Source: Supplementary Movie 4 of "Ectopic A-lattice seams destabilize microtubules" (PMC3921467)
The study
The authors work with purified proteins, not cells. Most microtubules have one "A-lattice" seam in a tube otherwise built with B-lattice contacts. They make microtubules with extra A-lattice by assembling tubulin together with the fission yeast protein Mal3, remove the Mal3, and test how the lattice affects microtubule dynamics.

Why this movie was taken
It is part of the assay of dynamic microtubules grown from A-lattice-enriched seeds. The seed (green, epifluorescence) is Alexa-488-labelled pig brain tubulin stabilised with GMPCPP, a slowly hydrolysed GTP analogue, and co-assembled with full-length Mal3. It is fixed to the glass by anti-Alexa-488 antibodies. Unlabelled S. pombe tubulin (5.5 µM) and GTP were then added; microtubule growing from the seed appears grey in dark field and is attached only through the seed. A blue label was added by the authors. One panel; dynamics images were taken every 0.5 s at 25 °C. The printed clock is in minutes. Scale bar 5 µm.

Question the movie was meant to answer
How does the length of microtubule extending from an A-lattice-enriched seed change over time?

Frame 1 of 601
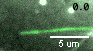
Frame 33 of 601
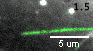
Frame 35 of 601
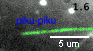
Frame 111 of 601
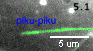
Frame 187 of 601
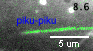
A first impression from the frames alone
The end changes from about 9 minutes without lasting growth to repeated growth and catastrophe, and the change follows loss of its original tip. Seen: for about 9 minutes, at constant tubulin, the end makes no lasting extension. The tip then drops back by about 0.4 µm near 9.0 minutes. The first resolvable extension starts at about 10.7 minutes, and four more clear cycles follow. Inference: the original tip may have been a poor or blocked template, for example tapered, mismatched in protofilament number, locally rich in A-lattice, carrying leftover Mal3, or stuck to antibody. Its removal would then have exposed a better template. If so, behaviour depends on the structure of the terminal few hundred nanometres and not only on the lattice type of the whole seed. A single transition on one end could be coincidence, and slow equilibration of temperature or tubulin is an alternative.

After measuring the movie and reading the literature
Seed tip shortens, but growth preceded the loss
In one microtubule, the stabilised seed lost about a third of a micrometre near 8–9 minutes and later growth spells were larger, but the end had already grown and collapsed before the loss, so it did not switch on growth, and whether it changed growth is untested.

The claim needs many ends, or seeds trimmed on purpose, to test whether tip loss changes growth. Neither is available: there is one loss, on one end. What follows is what that end shows.

The microtubule grows from a GMPCPP seed co-assembled with Mal3. The seed really shortens: its green edge moves inward by about 330 nm, with the best step between the 8.0 and 8.5 min exposures and larger than any of 500 shuffles. The seed's internal pattern and the reference bead do not move to match. The dark-field tip drops by about 0.4 µm at 8.85–9.15 min. A brightness change at 8.0 min and sparse green images leave the order of these events uncertain.

The end was not silent before the loss. It extends in the first minute, collapses by about 0.3 µm by 1.6 min, and regrows at about 7 nm/s at 7.45–8.2 min. The original tip could therefore template growth, which rules out a fully blocked tip.

Whether behaviour changed is mixed. Collapses number one or two before and five or six after, compatible with one rate (P 0.25–0.55). Against this, the end is unusually quiet from 1.6 to 8.8 min: no later window of that length is as quiet, the longest quiet spell is 7.3 min before and 3.3 min after, and later excursions reach further, 1.17 against 0.84 µm beyond the green end. A real change in excursion size is possible; its cause is untested. Drift of tubulin or temperature would also fit, and no second end in the crop can check it.

In Movie 3, 0 of 2 seeds shortens comparably, yet the A-enriched seed collapses nine times and grows from the first minute. Loss is not required for growth.

Figure 5a of the source paper matches this movie event by event and marks catastrophes at about 1.3 and 8.8 min around a dithering period. The paper explains dithering by high A-lattice content and proposes localised zones of lattice along GMPCPP microtubules. It does not, in what I read, link seed shortening to later growth. PMC8713758, which I opened, shows that severing at a lattice defect suppresses catastrophes, so the principle is known in another setting.

My best reading, at about 60%, is chance alternation of dithering and longer excursions with independent seed shortening. Replacement of a poor tip remains possible at just under 20%.

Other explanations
(a) A poor terminal template was lost, exposing a better one: about 20%. For: quieter before, larger excursions after; paper infers zones of different A-lattice content with sharp transitions along GMPCPP microtubules. Against: original tip grew and collapsed at 0–1.6 min and regrew at 7.45–8.2 min; collapse rate not shown to change; 1 event. A fully blocked tip is excluded.
(b) Slow change of tubulin or temperature: about 15%. For: growth fits rise from 3.5 nm/s to 5–9 nm/s, and later excursions are larger. Against: about 7 nm/s already at 7.45–8.2 min; growth at time zero. No second end in this crop, so untested.
(c) Imaging artefact: about 2% for the shortening itself; the 8.0 min gain change blurs its timing. Against: both channels stay shifted; bead and seed pattern do not move.
(d) Leftover Mal3 or antibody at the tip: about 3%, not testable here. The paper found that adding low Mal3 did not raise catastrophe.

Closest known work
PMC3921467 (opened): the nearest; same data, dithering and catastrophes marked, localised lattice zones proposed. Not said: that shortening of the seed precedes larger excursions. PMC8713758 (opened): lattice defects from protofilament mismatch promote catastrophes, and severing at the defect suppresses them. Same principle, tested there; differs in drug-induced defects in dynamic lattice, not spontaneous loss of an A-enriched seed tip. PMC6742484 (abstract only): tip structure and EB1 binding. Left as new: one unreplicated time coincidence. Seven searches found no paper on seed-tip loss followed by growth.

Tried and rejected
Sliding, stage drift, general bleaching (shaft-normalised green) and chance step rejected as causes of the shortening. Automatic green-exposure detection failed and was replaced by 12-frame blocks. A check failed on syntax; the Movie 3 B tracker crashed in a check and was rerun in a check, where seed length from both ends removes drift. The B tracker is limited by its search range at full extension, so its excursion lengths are not quoted. Shrinkage speeds in a check are underestimates (5-frame averaging). My first report gave the chance reading 75%; the quiet-window comparison in a check went against it and I lowered it.

